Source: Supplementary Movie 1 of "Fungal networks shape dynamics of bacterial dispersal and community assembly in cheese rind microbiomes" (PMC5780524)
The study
The authors use cheese rind microbes to study how bacteria and filamentous fungi interact. They grow the bacterium Serratia proteamaculans (strain BW106) with fungi isolated from cheese rinds, including Mucor lanceolatus (strain SN1), and examine bacterial distribution, genetics and community composition. Both strains came from the same Saint-Nectaire cheese.

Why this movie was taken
It is part of the first description of the two microbes together, at the scale of single cells. It is a single panel of Serratia cells with Mucor hyphae, captured at 400X magnification. The authors note a faint opacity difference between the liquid layer surrounding the hyphae and the background. No fluorescent marker or dye is stated for this movie, so the green tint should not be read as a reporter. The paper describes phase contrast imaging of co-cultures on thin agar, but does not say whether this colour movie was made that way. No clock or scale bar is visible in the first and last frames, and the frame interval is not stated.

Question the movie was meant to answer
Where are individual bacterial cells relative to the fungal hyphae, and what, if anything, do they do over time?

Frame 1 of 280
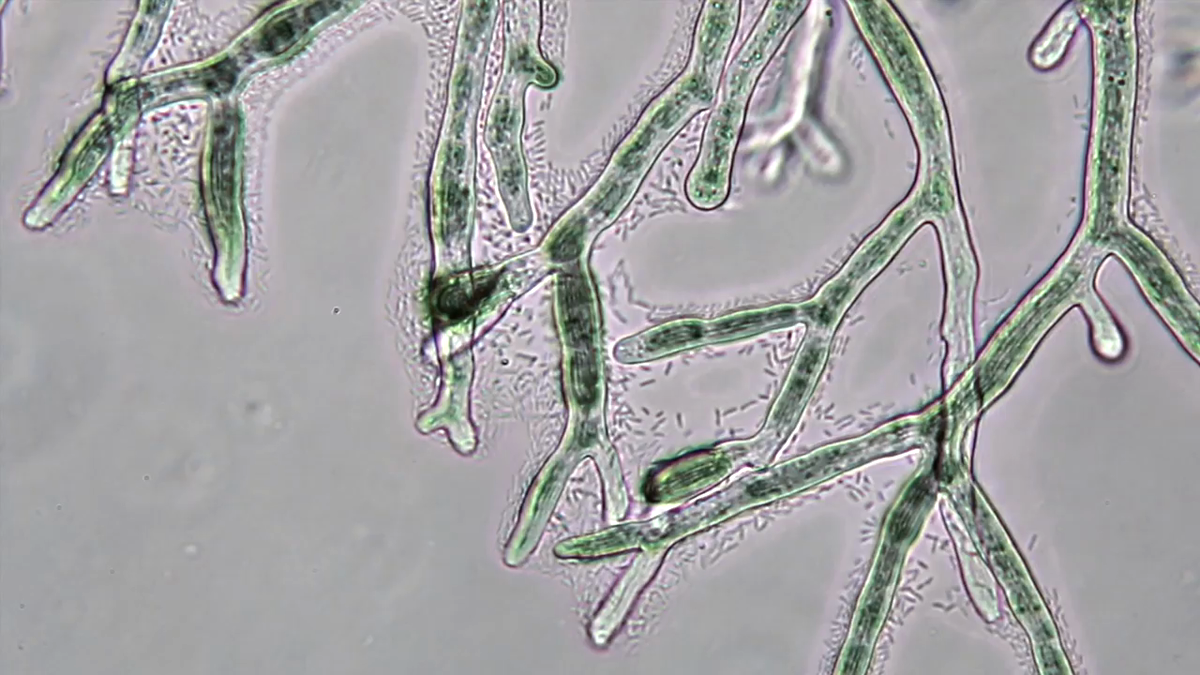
Two cheese-rind microbes share this surface. Mucor lanceolatus grows as broad, branching hyphae that extend at their tips; in Mucor generally these are tubes with few cross-walls, through which cytoplasm and nuclei can travel. Serratia proteamaculans is a far smaller rod. Serratia commonly swims with flagella, but needs continuous liquid to do so, and hyphae can hold a water film by capillarity across an otherwise drier surface. The experiment asks whether the bacteria use the space around the fungus, and whether they move through it, grow in it or simply stay put.

At this moment the Serratia cells are closely associated with the hyphae. Rods crowd along hyphal flanks and fill several gaps between neighbouring branches, while the open background is almost empty. Their outer limit follows the hyphal outline a few cell lengths away, and some rods stand side by side at that limit, which suggests a liquid edge confining them, although attachment or local growth could also concentrate cells. Colonization is uneven: the rods are sparser between some central branches, and few line parts of the hyphae farthest from the dense patches. Mucor's contents also vary, from dense, streaked cytoplasm to pale stretches that are probably vacuolated or partly emptied. One still cannot show whether any rod is swimming.

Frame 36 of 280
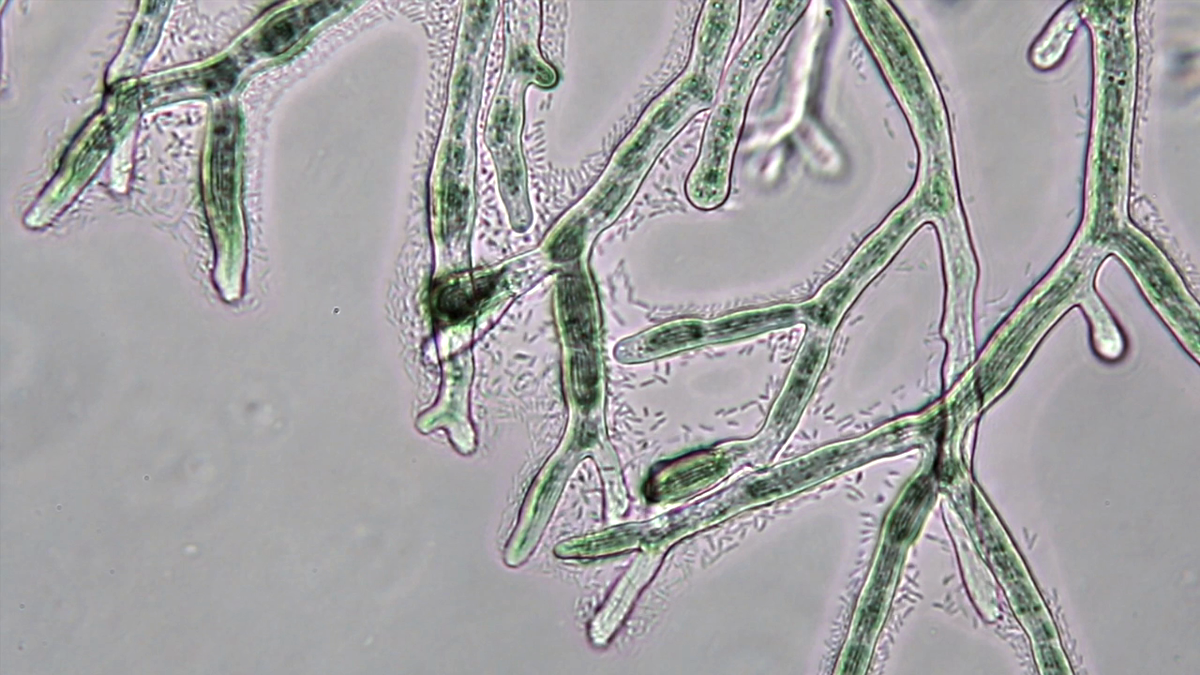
Serratia cells are moving wherever Mucor's branches hold a wide enough space between them, and only there. The liveliest spaces are the web between the two far-left branches, the inside of the central hypha's fork and the crowded patch beside it, while the hyphal tips stay where they were. The interval is therefore too short for visible fungal extension, and the rearrangement is not caused by hyphae pushing the cells. Followed from frame to frame, mobile rods keep a heading for several frames, and close neighbours go different ways. That argues against a shared current and fits flagellar swimming better than Brownian jostling, although jostling may contribute. On the lower rim of the small gap, a rod standing beside a diagonal row turns and falls into line with it.

Not every cell moves: many rods at the outer limit, including the short bent row beside the central hypha, hold their places and alignment. They are probably pinned where the liquid thins, or attached. The open centres of the larger gaps stay empty despite the traffic nearby, which strengthens the case for a confining liquid edge over attachment alone. Bacterial numbers show no clear rise, so this is redistribution rather than visible growth.

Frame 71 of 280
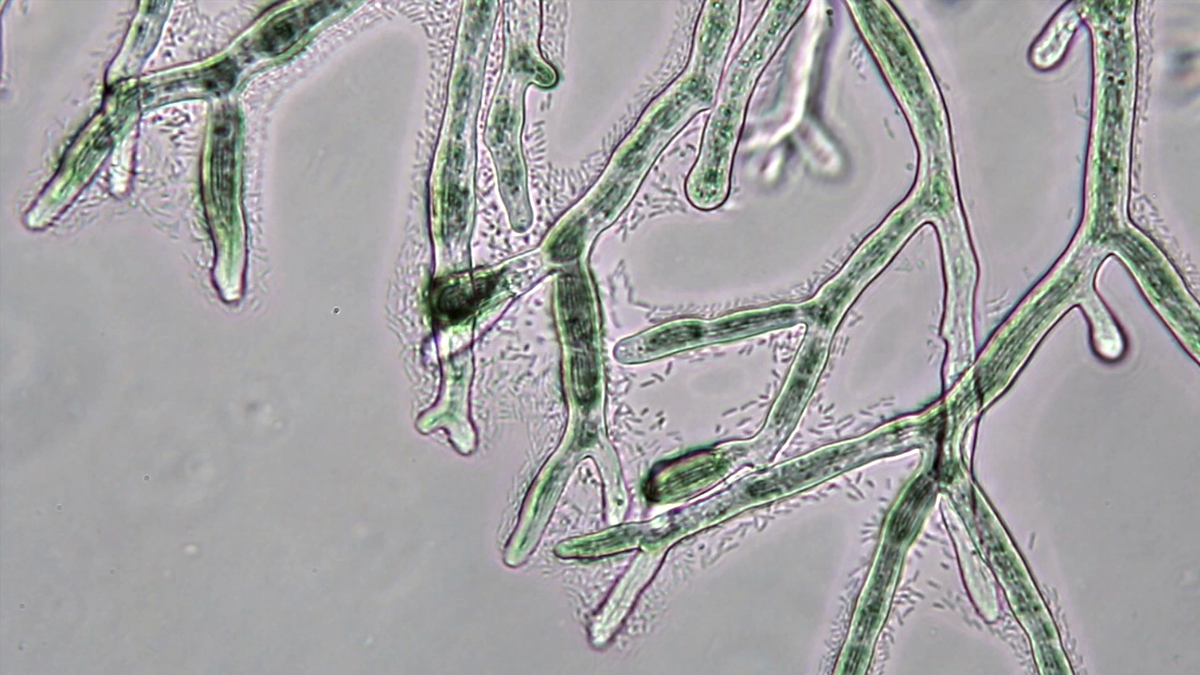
Serratia cells swim to the edge of the space Mucor provides and stop there instead of enlarging it. In the web inside the lower right fork, one rod leaves the interior near frame 48, keeps a nearly straight course for about three body lengths in some 14 frames, and reaches the loose group of rods along the web's open lower margin. Growth or Brownian motion would hardly carry a cell so far along one line, and its neighbours do not travel with it, so a current is unlikely. Rod-like bodies also shift across the width of the pale side branch in this fork. The film probably continues over or under that hypha, though the frames cannot exclude cells inside it.

Elsewhere, loose rods between the central hypha and the short side branch take up new positions, while the bent row at the edge of the upper gap keeps its shape. Mobile and fixed cells lie only a few cell lengths apart, so local film depth or attachment probably decides which can move. The large upper gap and the centre of the smaller gap stay empty. That supports a liquid boundary that cells seldom cross, though chemical attraction to the fungus could add to it. Mucor's tips and dense cytoplasm look unchanged.

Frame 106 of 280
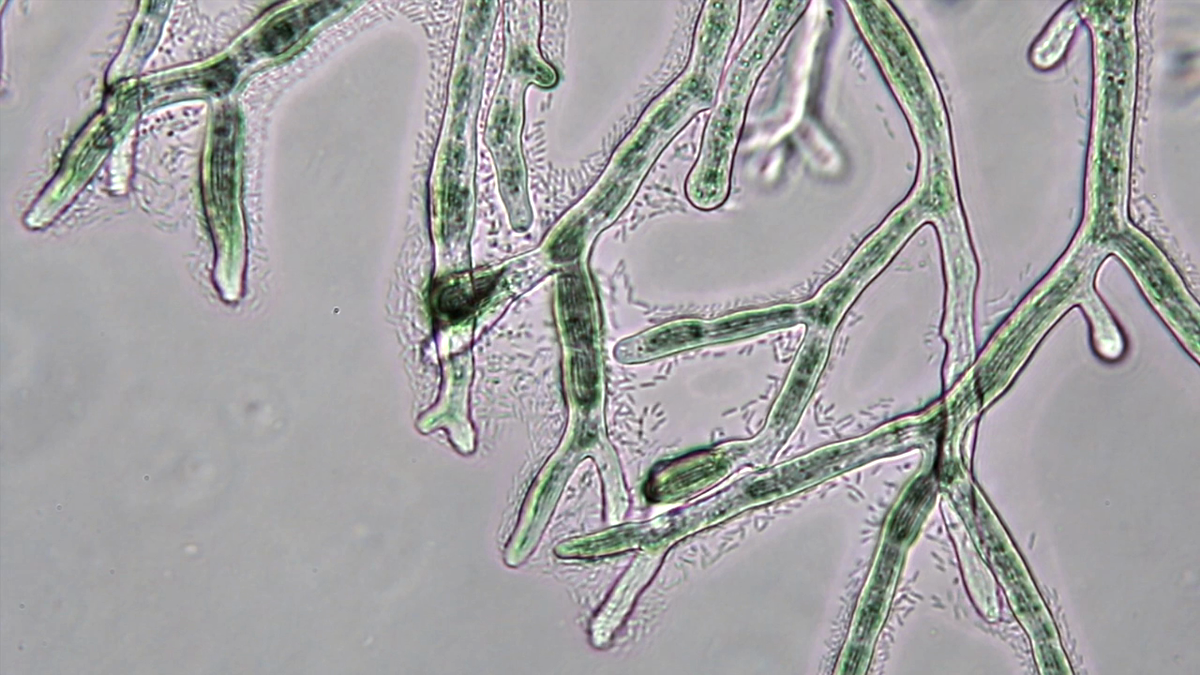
Serratia's traffic continues at a steady state: rods keep exchanging places inside the zone around Mucor, but the zone itself does not grow or empty. Movement is strongest in the web between the far-left branches and inside the central hypha's fork, with the crowded patch beside its fork-tipped neighbour also very active. These are spaces enclosed by hyphae on two or more sides, where a capillary film would be deepest. In the crowded patch around frames 100–106, several rods also shrink to dark dots beneath the connecting hypha and then change shape again. They are probably turning end-on, which would need a film deep enough for cells to tilt. That suits swimming better than gliding on the surface, although drifting particles cannot be excluded.

Across the central hypha, many rods near the short side branch stay put and the bent row at the upper gap's edge keeps its main line, while rods on the gap's lower rim move. Mobility therefore seems to depend on local conditions, probably film depth or attachment. Mucor's tips have not advanced and its dense cytoplasm shows no clear displacement, so fungal growth is not driving the bacterial movement here.

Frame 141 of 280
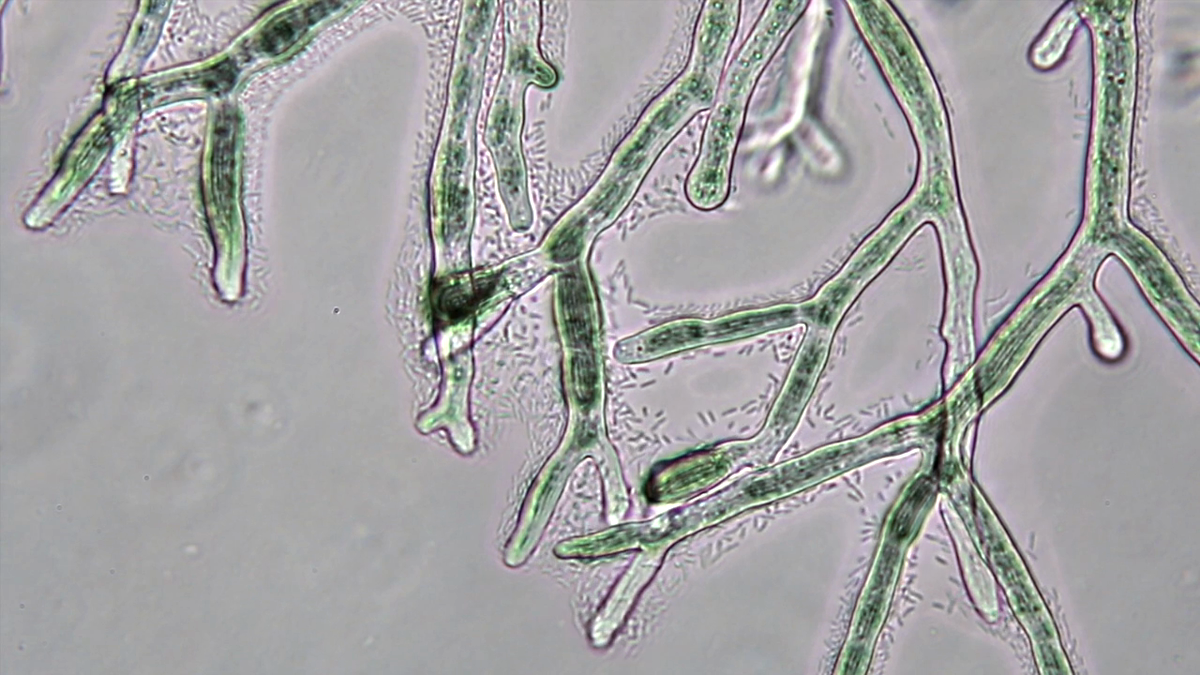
Serratia cells now cross from one part of the small gap to another by skirting its middle. One rod leaves the flank of the central hypha near frame 120 and by about frame 141 has reached the gap's lower rim, some three body lengths away. It passes along the outer part of the clear area without entering the faint oval at its centre. Other rods on the rim change spacing and angle, while two rods in the diagonal row there keep their places. The oval's tone is close to that of the open background, and the band around it is slightly paler. This suggests that the mobile cells stay in a liquid layer held between hyphae which thins toward the oval, although an optical halo beside the hyphae could add to the paler tone. A liquid limit explains the empty centre better than attachment to Mucor, since many of these rods do not touch a hypha.

The crowded patch on the central hypha's other flank still reshuffles, and the bent row at the upper gap's edge still holds. A directed crossing of this kind makes swimming the likeliest cause of the movement. Mucor shows no tip extension, and the film's outline is unchanged.

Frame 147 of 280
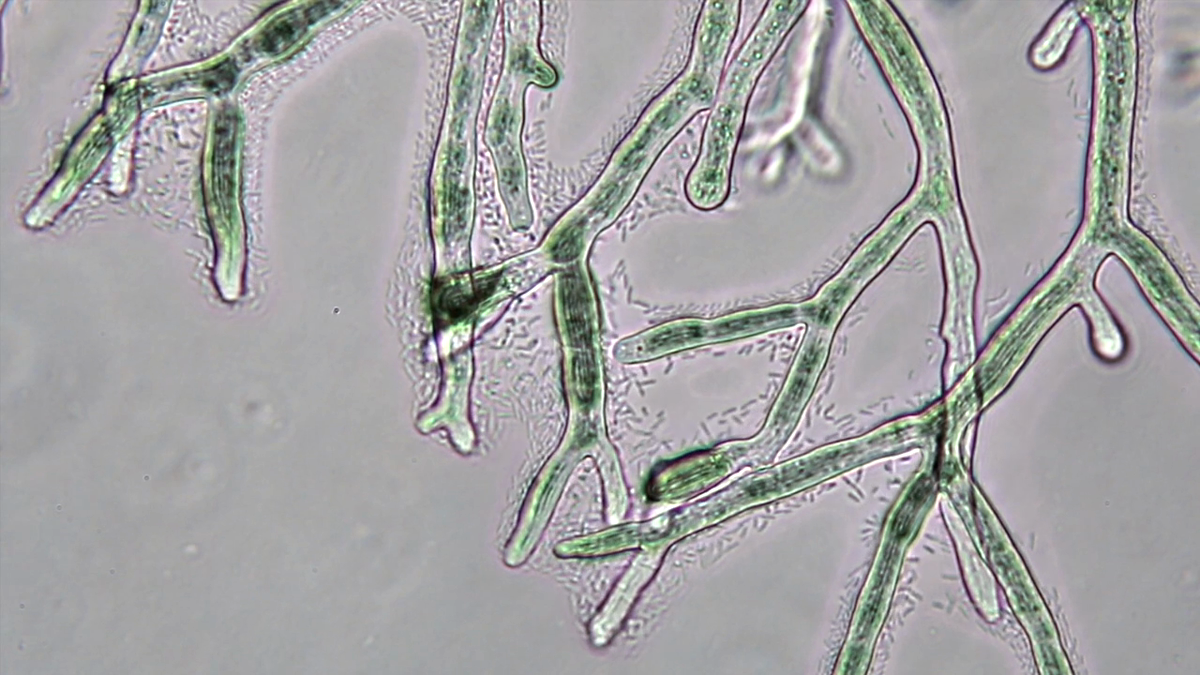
Serratia cells rearrange within this short interval without changing where the population lives. On the lower rim of the small gap, two rods that stood side by side part company: one swings round and takes its place at the end of the diagonal row, while the other moves away toward the hypha below. The two rods already in that row do not move. In the crowded patch between the central hypha and its fork-tipped neighbour, a dark dot with a bright spot appears near the connecting hypha, persists for about three frames and is followed at the same place by a short rod. This is probably one cell turning end-on and tipping back, as a swimmer could in a film deeper than its own width, though a particle crossing there is possible. Changes this quick rule out growth and division as the cause. Cells that part in different directions also argue against a current, and Brownian motion remains only a possible contributor.

The bent row at the upper gap's edge holds its shape throughout, so the mobile rods are not being carried by a shift of the whole preparation. Mucor's tips do not move. The look of its contents begins to shift across many hyphae at once, which points to a change of focus rather than to cytoplasm flowing.

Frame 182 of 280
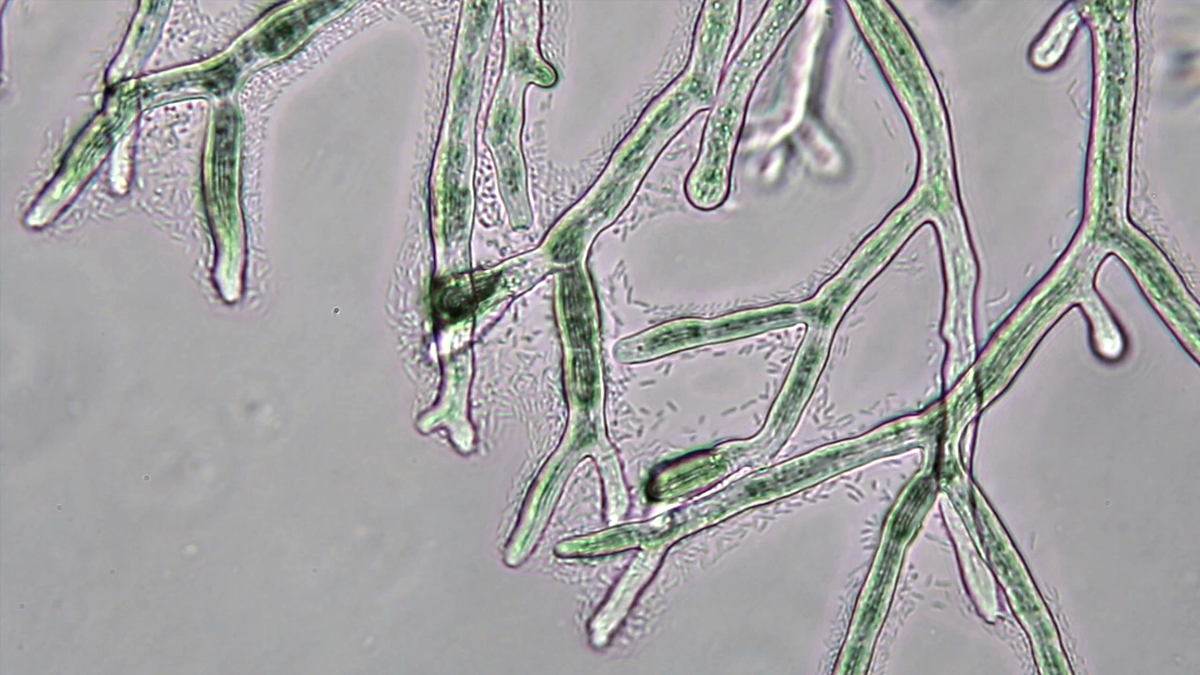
Serratia's movement continues without net spread, and its mobile and fixed cells occupy different parts of the same film. In the crowded patch between the central hypha and its fork-tipped neighbour, loosely spaced rods near the connecting hypha keep changing position and angle. Toward the patch's outer limit, the tightly packed, aligned rods largely keep their pattern. This arrangement fits a film deep enough for swimming in the interior and thin enough at its margin to pin cells, although crowding or attachment could also immobilize them.

The small gap beside the central hypha shows the same limit on movement. One slanted rod leaves the end of the diagonal row and works its way along the edge of the clear area toward the central hypha, covering about two body lengths, yet no cell enters the oval centre. The bent row at the upper gap's edge still holds. Mucor's tips stay in place, and once the focus settles early in the interval its streaked cytoplasm shows no clear displacement. Neither hyphal extension nor any visible cytoplasmic flow accounts for the bacterial traffic.

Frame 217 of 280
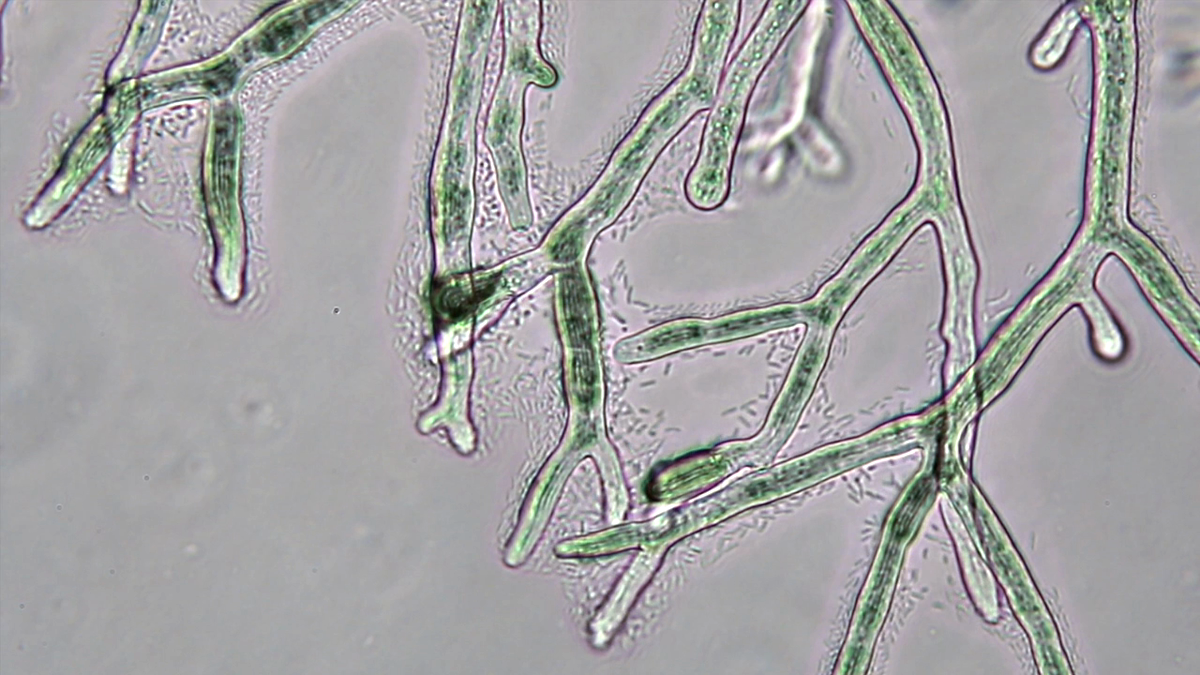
Serratia is still moving locally within a zone that keeps the same limits, so its overall distribution around Mucor is close to steady. Along the small gap's lower rim, one rod travels about three body lengths toward the central hypha within some 17 frames and ends among the rods gathered there. A second, slanted rod follows the edge of the clear area up toward the tip of the facing side branch and joins the cells beside it. Both go round the oval centre, and the pair of rods in the diagonal row does not move with them. Cells that cover such distances past stationary neighbours are most simply explained by swimming.

In the patch between the central hypha and its fork-tipped neighbour, loose rods change position and angle. Small dark dots show up briefly there, near the central fork and near the side branch's tip. These are probably rods turned end-on or passing out of focus, though debris cannot be excluded. The bent row at the upper gap's edge persists, so confinement has lasted although mobile cells run along the boundary. That favours a physical liquid edge, but does not exclude attraction to the fungus. Mucor shows no tip growth or clear cytoplasmic movement, and bacterial numbers do not visibly rise.

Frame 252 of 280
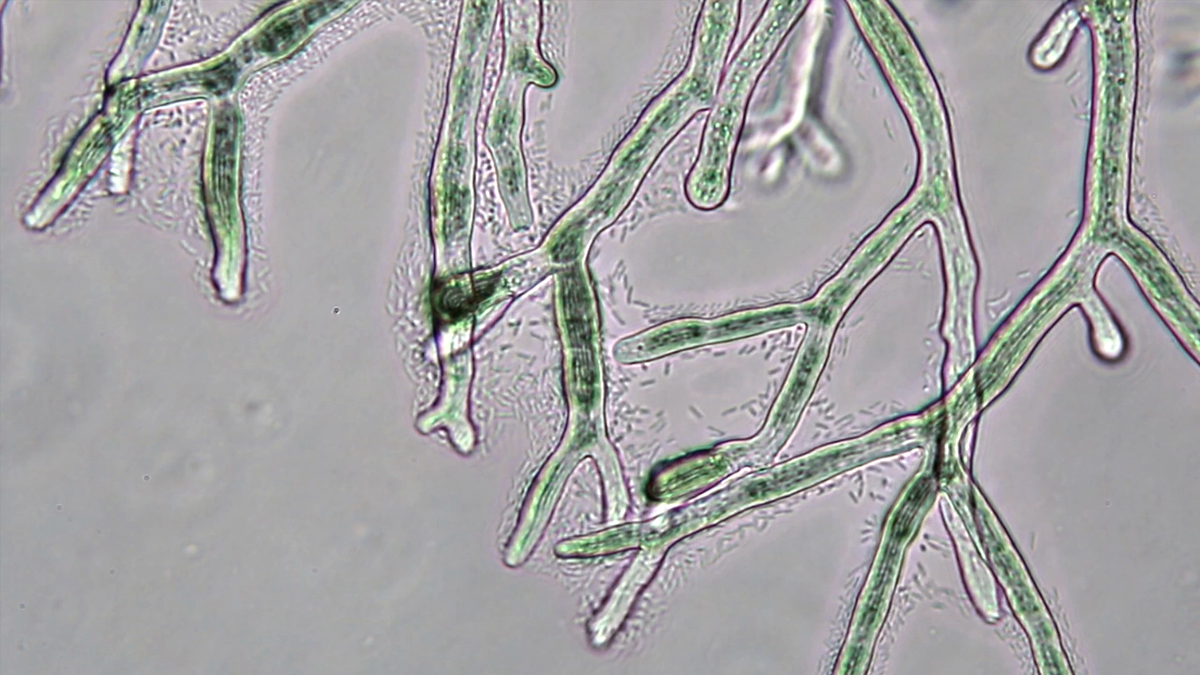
Serratia cells go on mixing within Mucor's surrounding film, with no net gain or loss of territory. Along the small gap's lower rim, a rod moves up from beside the lower hypha and joins others near the side branch, forming a loose cluster by about frame 236. By frame 252 the cluster has come apart again, and its members are spaced and angled differently, yet the oval centre remains clear. Cells therefore gather and disperse along the occupied band rather than filling the gap, as expected if liquid thins toward the centre. Such a brief grouping looks like chance meeting of swimming cells rather than the start of a fixed colony.

In the patch beside the fork-tipped hypha, loose rods keep reorienting, and small dark dots come and go near the connecting hypha. Their transience makes stationary debris less likely and fits cells tilting or changing depth, although drifting particles remain possible. The bent row at the upper gap's edge still holds, so mobility remains local. Swimming is probable, with Brownian motion a possible contributor. Mucor's tips and contents show no clear change.

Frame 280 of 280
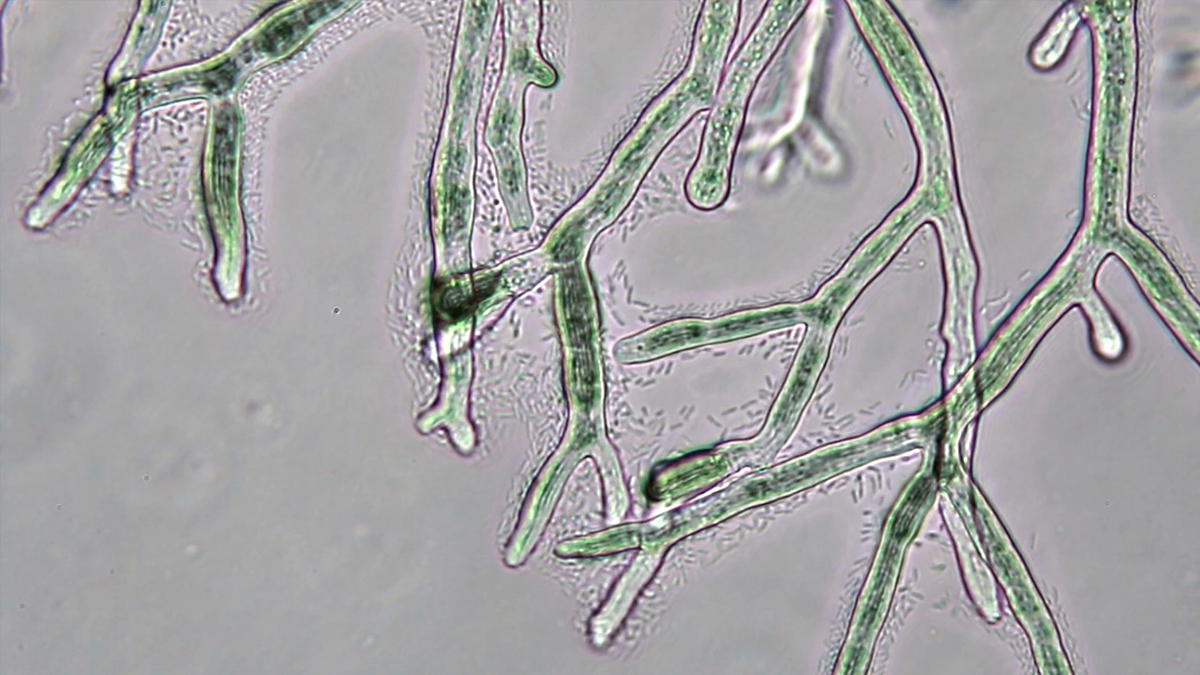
Serratia ends the movie as it began: its cells mix within Mucor's liquid zone without extending it. Along the small gap's lower rim, an upright rod drifts across from the middle of the rim and others close up beside it, so that loose rods regroup into a more closely spaced cluster. Several rods beneath the facing side branch and the bent row at the upper gap's edge keep their places. The cluster forms along the occupied band and the oval centre stays clear, so this is again redistribution rather than growth or invasion. In the crowded patch, interior rods are reoriented while its outer limit holds.

Taken together, the movie supports a film around the hyphae that is wet enough for movement in places and probably too thin at its edges. Individual rods have been seen to keep a heading for several frames and to cover a few body lengths while their neighbours stay put or go elsewhere, so flagellar swimming is the likeliest cause. A non-flagellated mutant would be needed to show that flagella drive it. Mucor shows no tip growth, so it acts here as a static scaffold. The movie shows local movement beside hyphae; long-distance bacterial dispersal along them remains an inference.

